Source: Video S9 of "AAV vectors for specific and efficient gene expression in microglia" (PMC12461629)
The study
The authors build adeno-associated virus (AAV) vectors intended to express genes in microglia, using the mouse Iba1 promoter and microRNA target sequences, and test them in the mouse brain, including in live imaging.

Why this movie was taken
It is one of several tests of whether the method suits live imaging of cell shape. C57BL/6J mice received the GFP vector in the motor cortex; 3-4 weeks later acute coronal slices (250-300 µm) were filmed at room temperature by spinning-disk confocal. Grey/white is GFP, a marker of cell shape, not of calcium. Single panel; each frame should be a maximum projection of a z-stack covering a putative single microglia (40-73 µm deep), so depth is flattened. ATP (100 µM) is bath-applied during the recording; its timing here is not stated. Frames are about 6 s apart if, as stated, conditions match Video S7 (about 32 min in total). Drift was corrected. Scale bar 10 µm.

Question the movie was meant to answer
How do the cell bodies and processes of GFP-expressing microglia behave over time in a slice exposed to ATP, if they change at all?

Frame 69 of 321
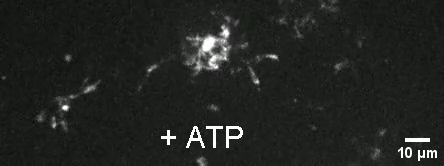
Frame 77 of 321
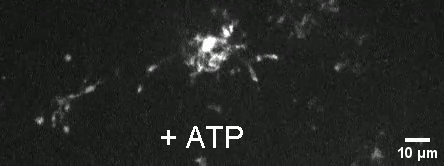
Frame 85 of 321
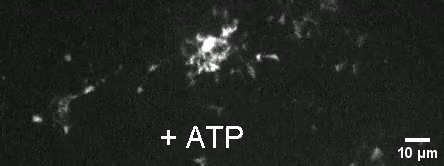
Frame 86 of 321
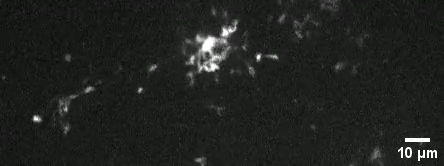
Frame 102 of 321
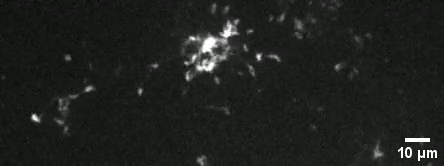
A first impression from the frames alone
One branch empties while others extend, and the two behaviours reverse at nearly the same time. Seen: the swollen-tip branch loses its bright outer stretch by about frames 83-86, while the opposite flank advances, the arc gains a distal bead and the isolated patch elongates. Around frames 110-132 this swaps: the swollen-tip branch refills as the arc's bead disappears (by about frame 120) and the patch's strand collapses (by frame 129). The flank process withdraws later, by about frame 153. Inference: branches may compete for limited cytoplasm, membrane or actin, or may respond to the same nucleotide with opposite signs because their local receptors or starting states differ. It is not shown that all these structures belong to one cell.

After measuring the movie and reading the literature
Microglia lose old branches while growing new tips
In three of three filmed mouse microglia washed with ATP, parts of existing branches thinned or shortened while new swollen tips or strands appeared, and much of this, but not all, reversed within minutes of ATP being removed.

Microglia are known to extend processes when they meet ATP. The first reader saw one branch shrink while other parts grew, and both trends swap. What is missing comes first: these flattened, partly saturated 8-bit movies allow no mass balance, the no-ATP movies last only about 5-7 minutes, and a blind all-pixel test of old against new territory was inconsistent across the three ATP movies. The observation stands; its cause does not follow.

Seen here: the swollen-tip branch shortens by about 6 µm between frames 60 and 88, during the ATP label (frames 40-85), leaving a dot where its tip had been. A bead grows on the left arc (half-rise frame 74), then a strand from the isolated patch (88), then a flank process (103). Bead and strand halve by 118-121, the flank by 135. The branch regrows as a thin thread, but refills only partly: 0.38 of its distal and 0.77 of its proximal signal over frames 150-180. Retraction along the axis and drift of at most 0.6 px argue against focus loss.

The split is not simply branch against branch: the arc's own shaft fades while its bead fills. But the swollen-tip branch and the horizontal process lose their outer ends, and both also change outside the ATP period.

Loss beside gain after ATP appears in 3 of 3 projected ATP movies, one main cell each. In S8, two shafts fall by 43% and 63% as nearby bulbs brighten, then recover almost fully; in S7, the upper-left branch falls 43% and regains about 60% of that loss. These regions were chosen by eye. Against an ATP effect on the losses, one no-ATP movie (S5) reaches gain, loss and total as large as those here, and both no-ATP cores fall to about 0.8.

I read this as a partly reversible rearrangement in these three cells. That ATP drives the losses, and that material moves between parts, are untested. Competition is not supported: a shared stimulus can produce the same opposite time courses, and projected totals rise. Whether the arc and patch belong to the central cell is unproven.

Figure S5 shows beads and their later absence in other cells; the text describes elongation only. A 2026 Glia paper already reports ATP-evoked extension with retraction of processes facing away from a pipette, and proposes membrane redistribution. What remains new is narrow: intermingled loss and gain under bath ATP, partly to fully undone afterwards.

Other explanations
Not mutually exclusive.
1. Branches compete for limited material, the reader's view (about 15%). For: opposite time courses. Against: one shared stimulus produces such correlations without competition; the arc contains a losing and a gaining part; projected totals rise. Untested, not excluded.
2. Opposite-sign nucleotide responses from differing receptors or state, or retraction by adenosine formed from ATP (about 15%). For: none direct. Against: some loss starts during ATP and is regained after it. Untested.
3. Ordinary surveillance turnover around ATP (about 25% for the losses). For: S5 without ATP has gain and loss of the same size; tip and horizontal process change outside ATP too. Against: gains and losses start after ATP in 3 of 3 movies from a quiet baseline. The controls are too short to show whether turnover returns.
4. Focus, drift or display artefact (about 5%). For: a process leaving the stack would vanish. Against: axial shortening with a remnant, drift at most 0.6 px, S7 left bead steady.
5. Some parts belong to another cell (about 20% for arc bead or isolated patch). Their connection to the central cell is not visible throughout. Bulbs in S8 are near the shafts, but continuity is not traced either.

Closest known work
PMC13296839 (Glia 2026; opened by passages) is nearest. In mouse slices a pipette of 3 mM ATP made facing processes extend while those facing away retracted on a similar timescale; the authors propose rapid membrane redistribution. Same: extension with retraction within minutes of ATP, and the redistribution idea. Left as new: bath ATP without an imposed lateral source, loss and gain intermingled around one cell, and partial-to-full return after ATP.
PMC10929239 (opened): extension speed to ATP and motility index of extending and retracting pixels in slices; no bath washout in passages read.
PMC5783715 (opened): surveillance extension/retraction, chemotaxis to ATP; blocking THIK-1 retracts processes. No bath-ATP trade-off in passages read.
PMC6916289 (opened): extension/retraction indices; cAMP lowers ramification. Different question.
PMC7798195, PMC2857828: seen in search only.
From memory, not verified: transient NMDA/ATP-evoked outgrowth with bulbous tips in slices (2014). Adenosine A2A-driven retraction (2009): PMC2712729 not available; cited in PMC6916289's reference list.

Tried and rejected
First gain/loss run masked too much because the label detector caught cell pixels; redone with hand-set masks (some S8 label pixels remained, so S8 sums there are slightly contaminated; masked). Zero-sum exchange: not shown, totals rise. Blind old-foreground versus new-territory test: -0.36, +0.33, -0.59 with ATP; +0.46, +0.24 without; increments +0.22, +0.23, -0.03 with ATP. In S7 old-foreground signal rose to 1.43, opposite to shaft loss. Increment correlations in the main movie (12 points) were weak to moderate. Late correlations between ROIs are mixed. First static ROI missed its bead; patch and horizontal kymographs missed their structures.

